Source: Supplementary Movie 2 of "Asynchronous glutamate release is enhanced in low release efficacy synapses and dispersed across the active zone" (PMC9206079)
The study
The authors image glutamate release from presynaptic boutons of single pyramidal-like neurons in mouse neocortical culture. They compare synchronous release (within 10 ms of the somatic action potential) with asynchronous release (later than 10 ms).

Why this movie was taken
It is the animated version of a figure panel illustrating how single-vesicle release events are localised in one representative wild-type bouton. The axon carries the glutamate sensor SF-iGluSnFR (grey, brighter where glutamate is detected), and the neuron was stimulated with 51 action potentials at 5 Hz. According to the methods, each event image averages three 4-ms frames after deconvolution, and the figure's images are wavelet filtered. Successive images are therefore selected events, not continuous real time; no clock is shown. White line: bouton outline from the maximal projection of the deconvolved stack. Cross: position from a 2D Gaussian fit. The shown frames have red crosses; red marks asynchronous and blue synchronous events elsewhere in the paper, but whether that code applies here is not stated. Camera pixel 183.3 nm; scale bar 500 nm.

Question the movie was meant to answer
Where within the bouton is each single-vesicle release event located, and how do the positions compare between events?

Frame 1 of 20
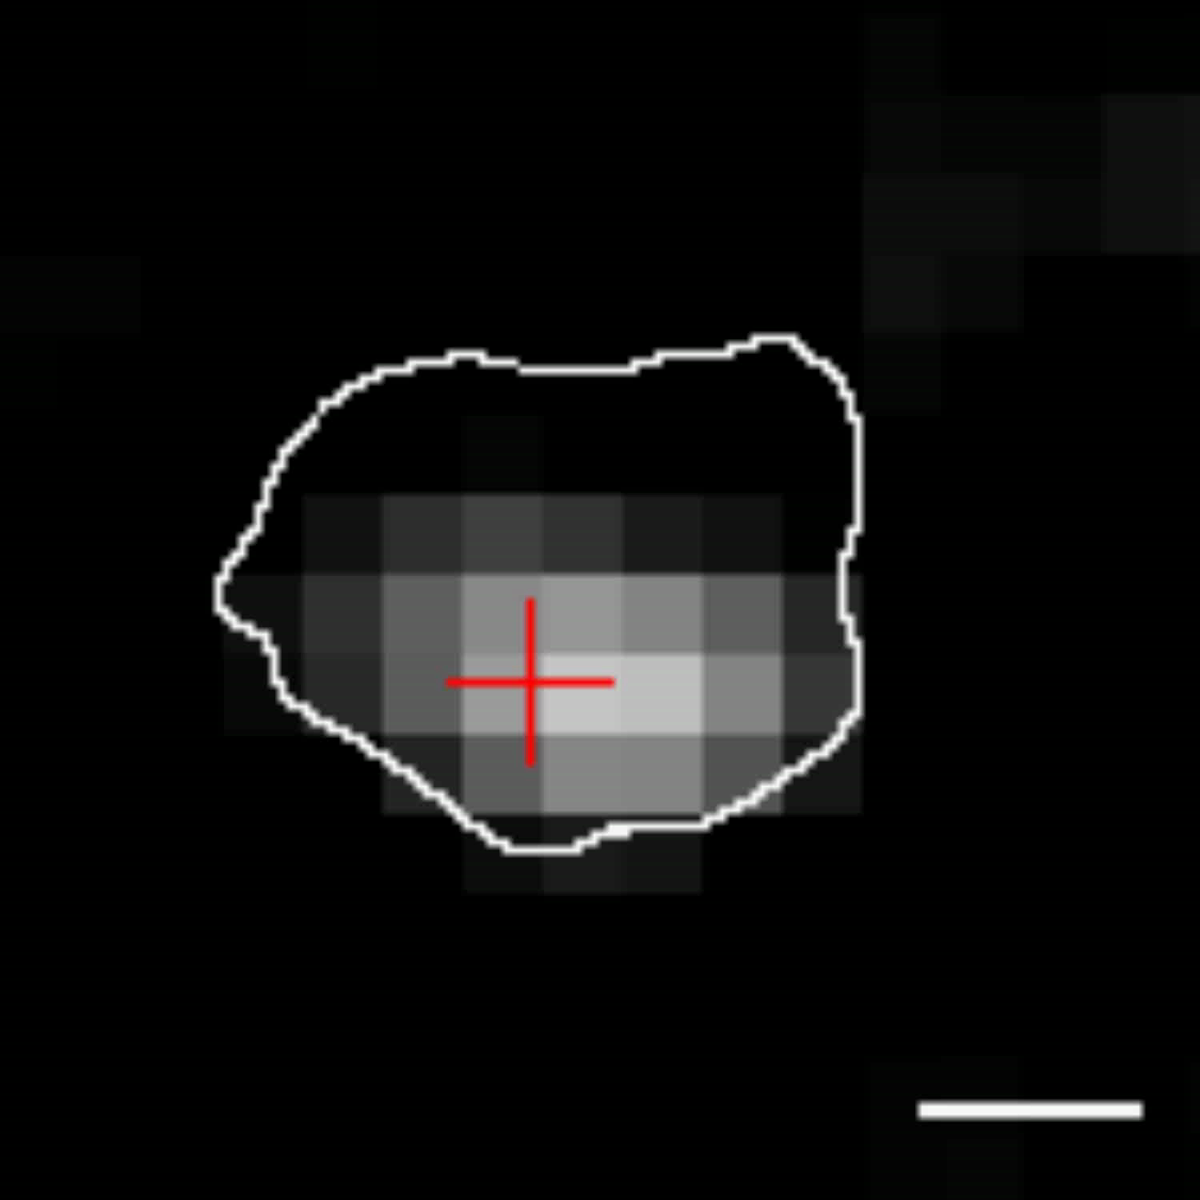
This is one glutamatergic bouton on a cortical axon. Its outline, about 1.5 by 1.2 µm, was drawn from the projected image stack; no axon shaft shows outside it, so it probably marks where glutamate was detected, optical blur included, rather than the swelling's anatomical size. When an action potential arrives, calcium channels open and calcium acting on sensors such as synaptotagmins drives docked vesicles to fuse at the active zone, the release face opposite the postsynaptic receptors. In other work, synchronous release is tied to vesicles close to calcium channels, whereas asynchronous release follows slower or residual calcium and may use partly different sites [PMC10174687]. SF-iGluSnFR on the axon's outer surface brightens when it binds released glutamate, so each fusion marks its own location. The experiment asks whether successive single-vesicle events reuse one place or are scattered across the bouton.

Here the bouton has just released glutamate: the sensor is brightest in one half of the outlined area, close to its edge, while the opposite side stays dark. A vesicle is only about 40 nm wide, so this patch, several 183-nm pixels across, reflects glutamate spread and optical blur rather than the size of the fusion site. The fitted position lies roughly 130 nm from the centre of the patch, so I would not read this site more finely than that. One event cannot show whether the location is preferred, and the frame alone does not say whether release was synchronous or asynchronous.

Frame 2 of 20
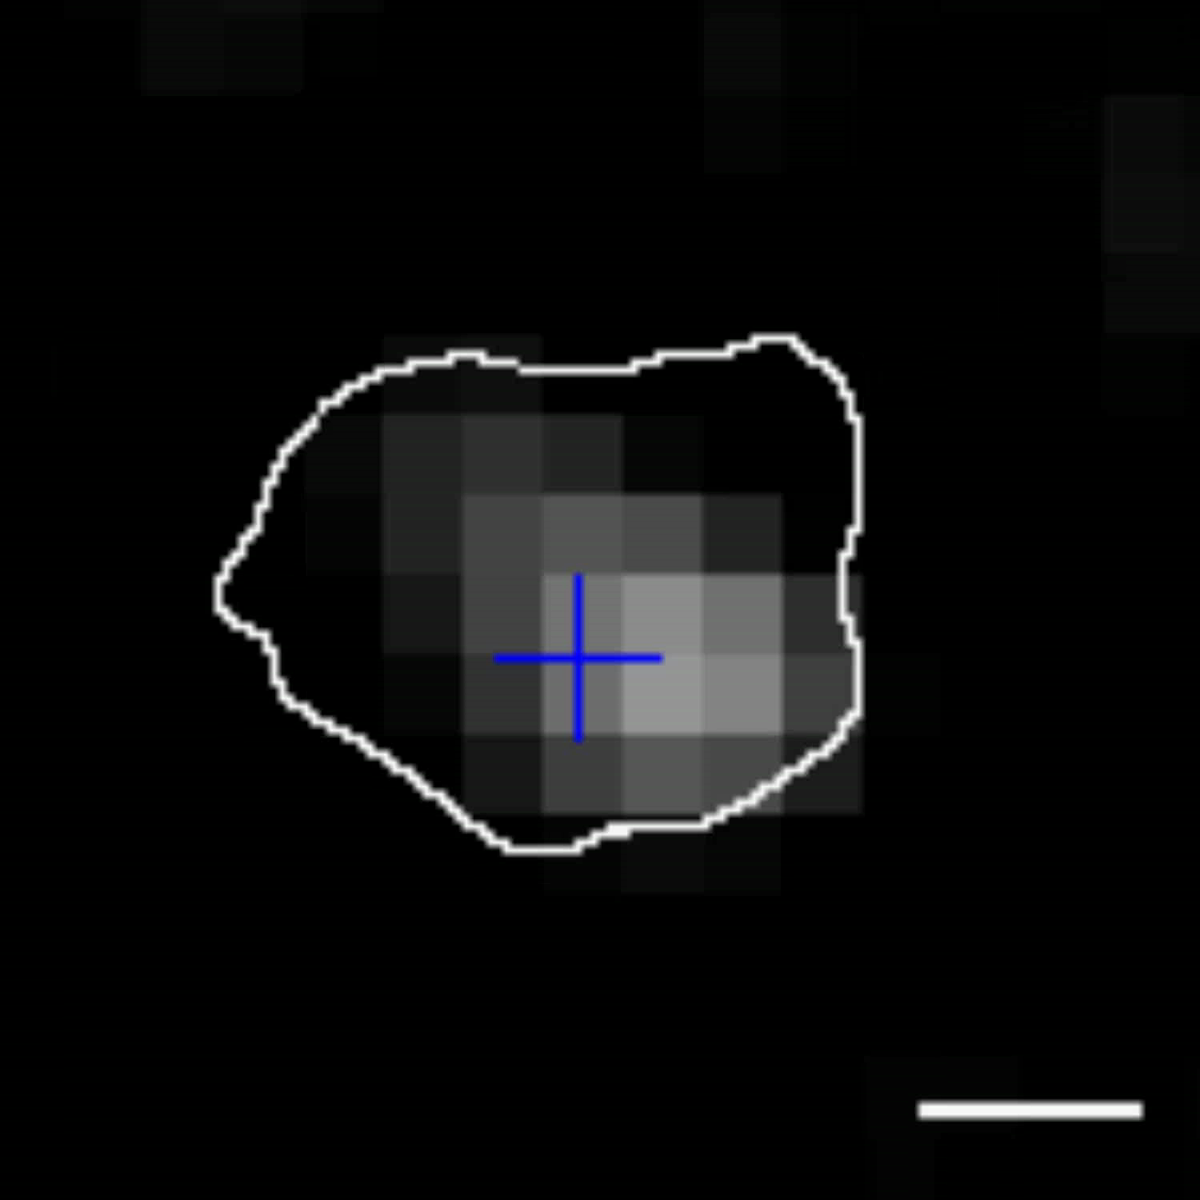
The bouton has released glutamate again, from nearly the same part of its membrane. The SF-iGluSnFR patch stays in the same half of the bouton, and its fitted position has moved only about 120 nm, less than one camera pixel. The cross has switched to the class the paper uses for synchronous release. If that code holds here, as the switch suggests, frame 1 was asynchronous and this vesicle fused within 10 ms of its spike. Both modes could then draw on one active zone or on closely neighbouring sites, but two events cannot establish that.

The sensor's peak is dimmer, perhaps because this vesicle held less glutamate or because fusion fell differently within the averaged frames. A faint tail reaches across the bouton, probably spreading glutamate or residual noise rather than a second fusion. The fit again sits about 200 nm to the same side of the peak, so a shared offset is likely, and relative positions are safer than absolute ones.

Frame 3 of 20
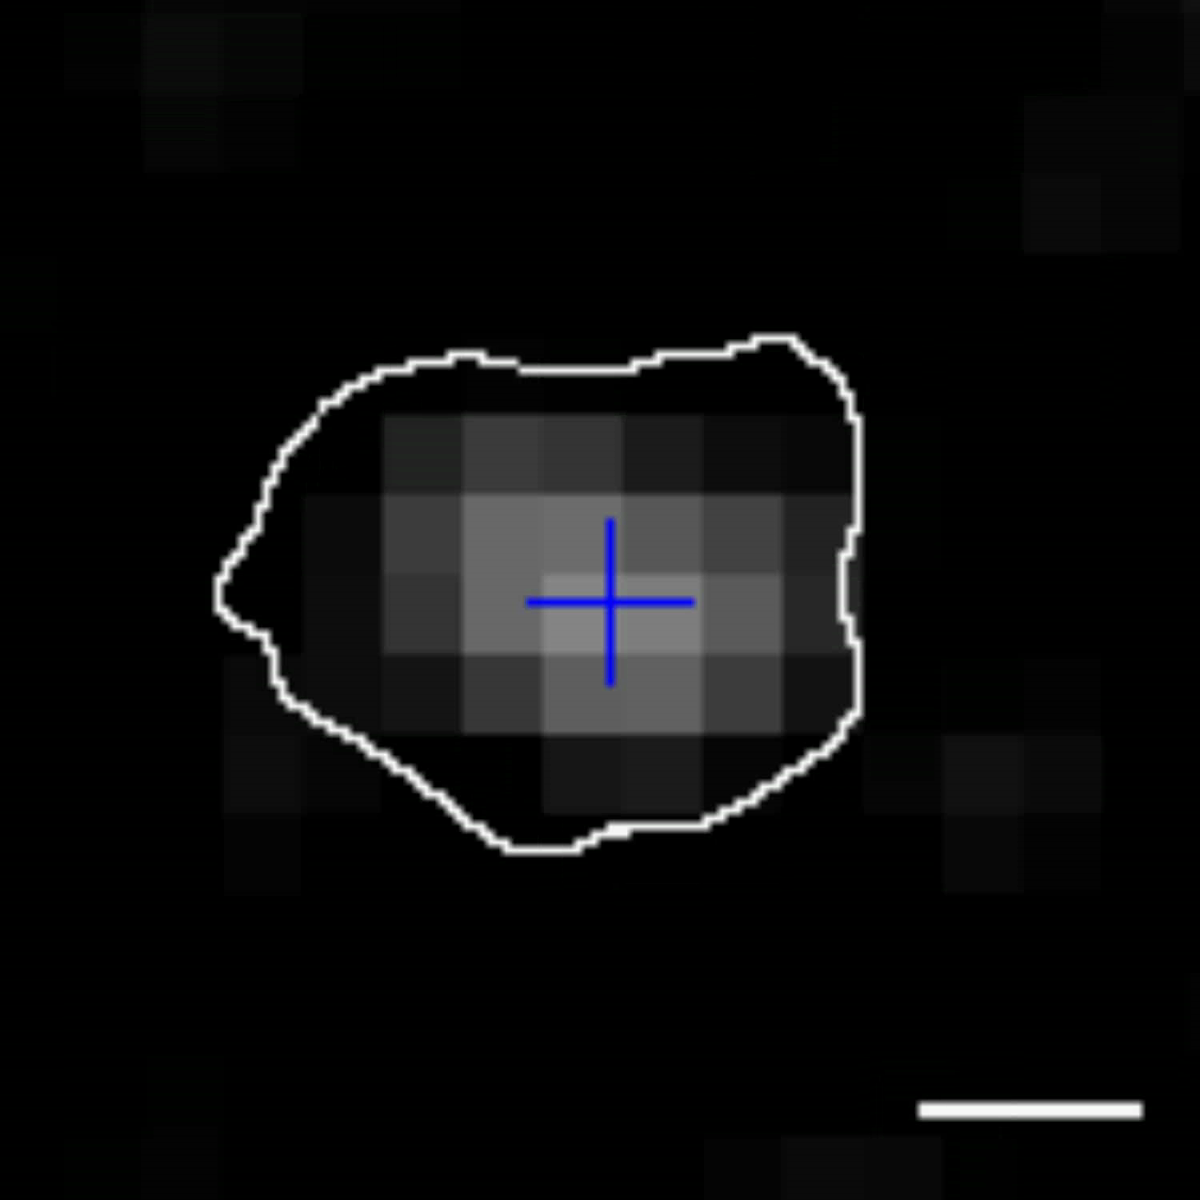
The bouton releases glutamate a third time, again probably synchronously if the cross code holds, but the sensor response now lies nearer the bouton's middle. The fitted position is about 145 nm from the previous one, still under one camera pixel. In other central synapses, an active zone a few hundred nanometres wide contains several docking sites, so successive spikes could fuse vesicles at different sites within one zone. Localisation error could also produce a shift this small.

SF-iGluSnFR is slightly dimmer at its peak and more evenly spread, with a shoulder toward the side that was darker before. Glutamate diffusion or noise in a weak event could explain this; two vesicles fusing together is possible, but the peak is not brighter as that might predict. The fit now nearly coincides with the peak, so the shared offset I suggested earlier is not constant. Peak and fit also moved in different directions, so this event does not yet establish a distinct release site.

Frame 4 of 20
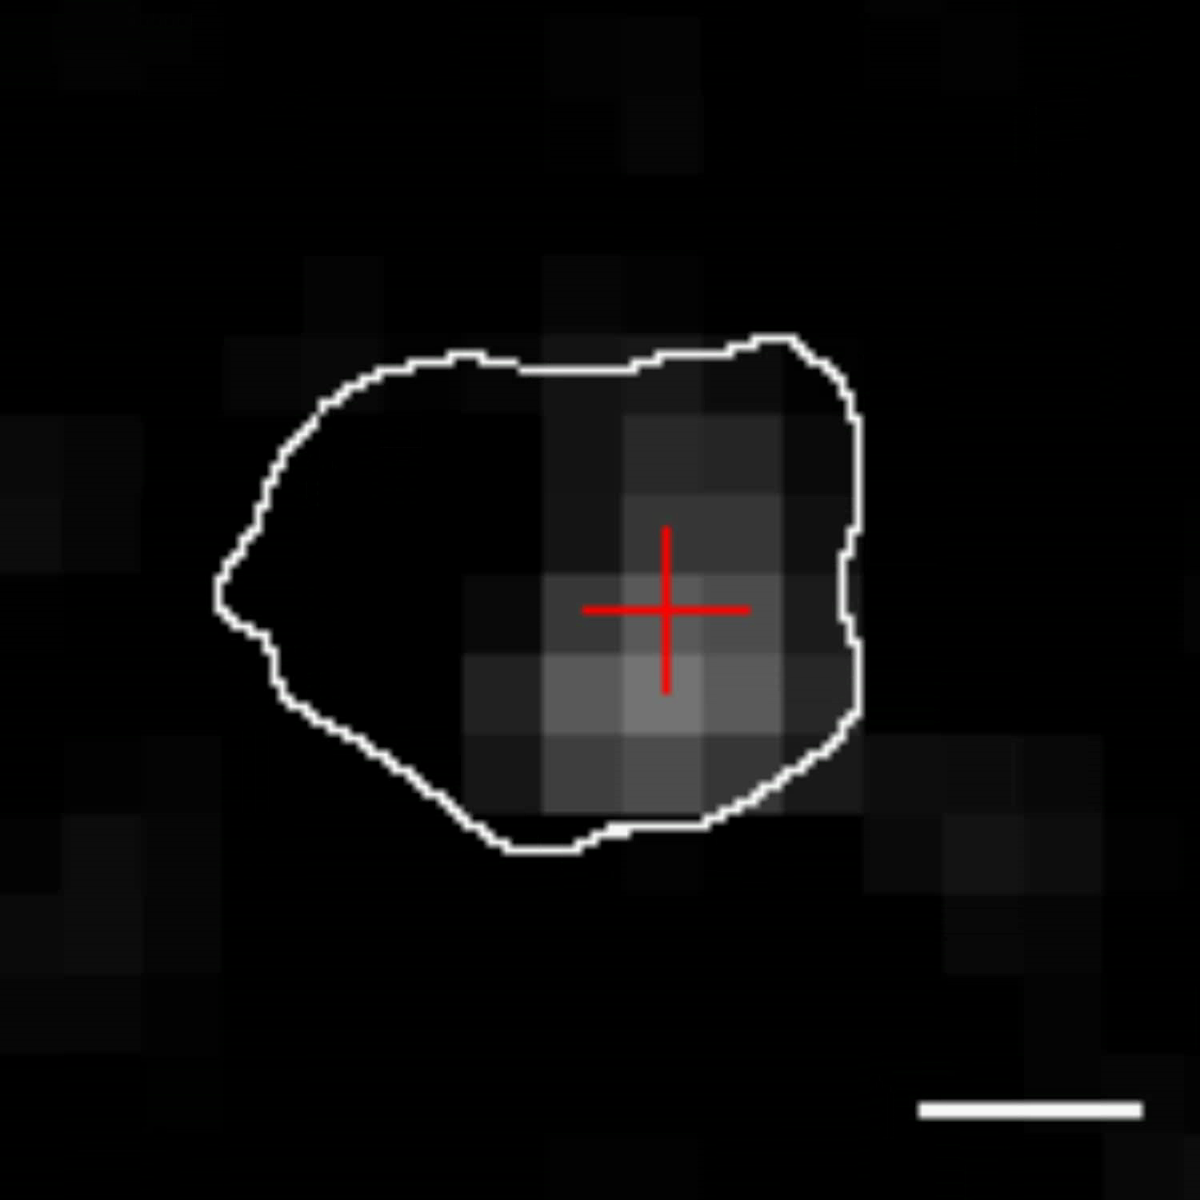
The bouton releases glutamate a fourth time, now probably asynchronously if the cross code holds, from the half it used in the first two events. The SF-iGluSnFR response has withdrawn from the middle and far side and peaks near the bouton's edge, about 260 nm from the previous peak, while the fitted position moves only about 130 nm. A vesicle fusing late, on residual calcium, could therefore occupy another docking site in the same active zone, but a fitted shift below one pixel could still be localisation error.

The peak is slightly dimmer and the summed signal about a quarter lower, so less glutamate was probably detected; vesicle content, distance from the sensor or noise could each explain this. The fit again lies about 195 nm from the peak, toward a faint tail crossing the bouton, which may have pulled it.

The fits have so far stepped steadily along the bouton, away from its tapered end. The two probable asynchronous events, this one and frame 1, lie about 350 nm apart by their fits and 230 nm by the centres of their patches. That makes repeated use of one spot unlikely, although both fits sit off their patches, and four events cannot separate the two release modes.

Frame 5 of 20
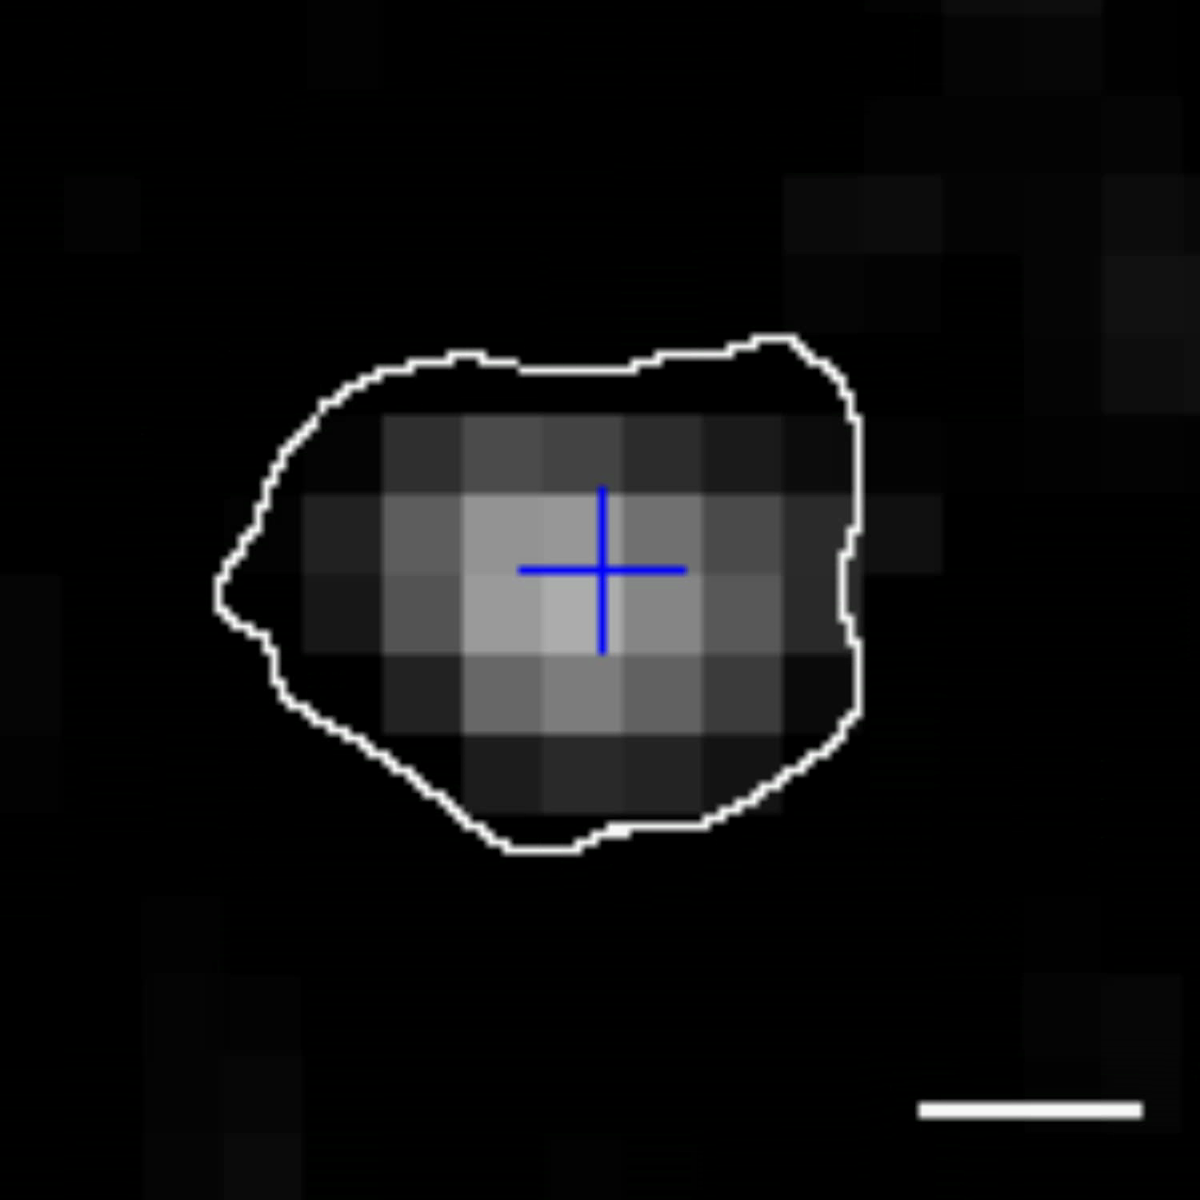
The bouton releases glutamate a fifth time, probably synchronously by the cross code, and detects far more of it than in frame 4. The SF-iGluSnFR peak is about half again as bright and the patch spreads across the bouton's middle, raising the summed signal by about three-quarters if the display scale is constant. A fuller vesicle, or fusion better matched to the averaged frames, could explain this. Two vesicles fusing at separate sites would also give a bright, broad response, though the event was analysed as a single vesicle.

The fitted position moves about 170 nm toward the middle and the centre of the patch about 240 nm, the largest step so far by both measures. Since this signal is strong, noise is a less convincing explanation, so vesicles probably fuse at more than one place within the active zone. The middle is not clearly reserved for synchronous release: frame 2, of the same class, lay in the other events' half.

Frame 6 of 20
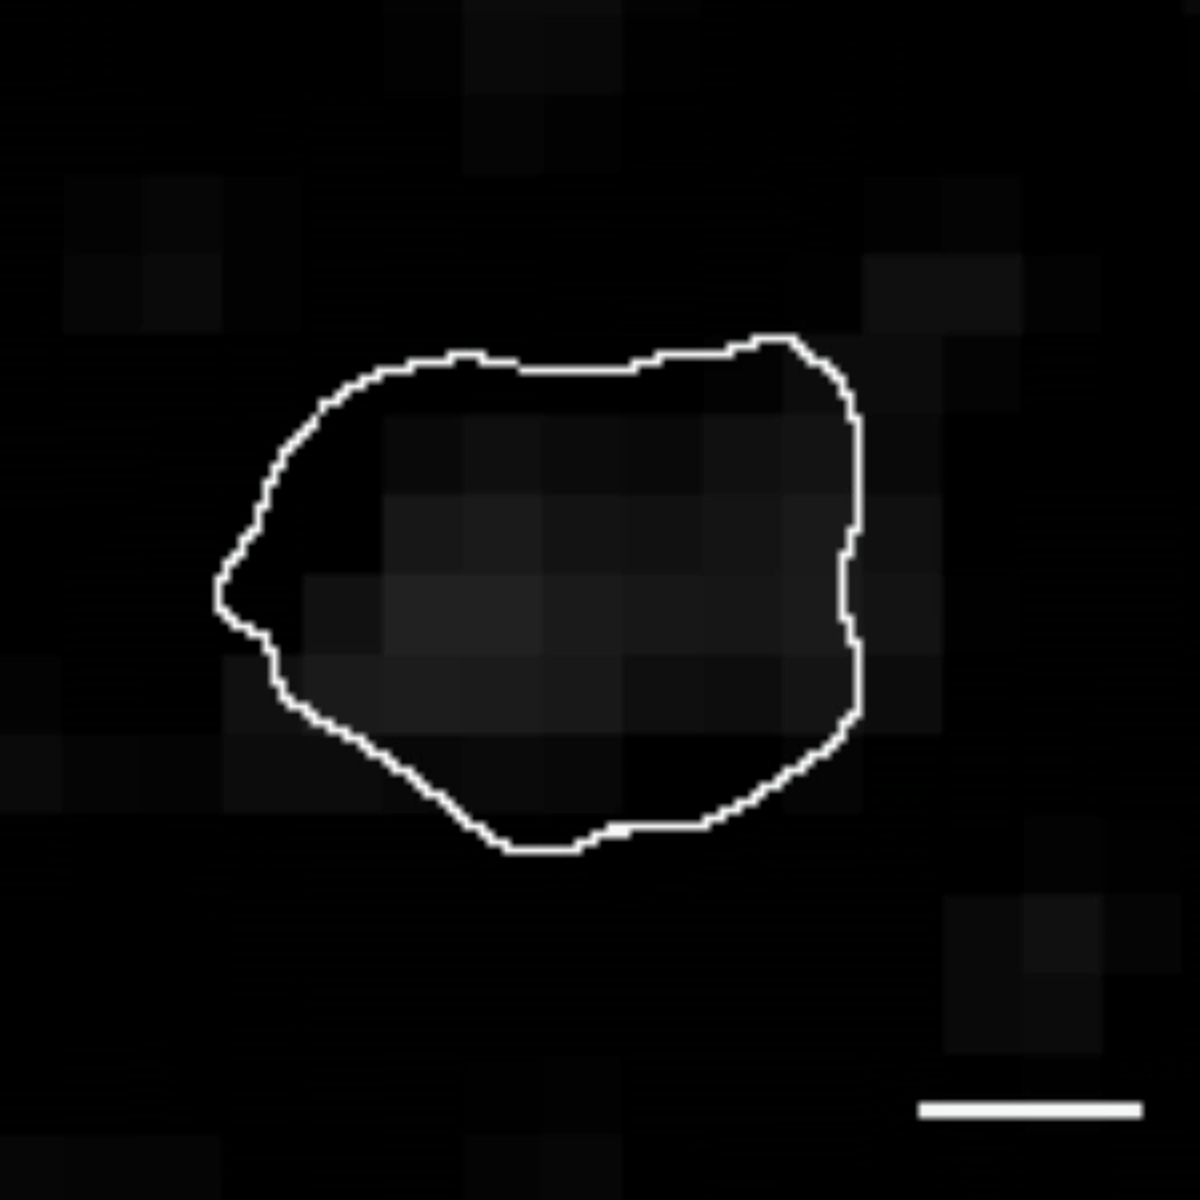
The bouton gives only a weak glutamate signal here, with no single place that could be called a release site. No position is fitted, and SF-iGluSnFR drops to roughly a fifth of its previous peak. The signal is not absent, however: spread thinly across most of the outline, it still sums to about a third of frame 5 and half of frame 4, and it is brighter than the scattered flecks outside. If this image was selected as a release event like the others, the likeliest reading is a release too weak or too spread out to localise. A failure to release is the alternative, since calcium entry only makes fusion probable and recently emptied docking sites may not all have refilled; without a clock, the movie cannot decide.

The faint signal is strongest toward the tapered end, away from the brightest parts of the first five events, with a second weak rise at the opposite edge. It is therefore not simply a dimmer copy of an earlier patch. Leftover glutamate on the sensor is possible but should be small: responses in this study decay with a time constant near 68 ms, so release on a spike 200 ms earlier would leave only about 5%. The drop confirms that the earlier bright patches were transient release rather than fixed sensor brightness, but it adds nothing about site reuse.

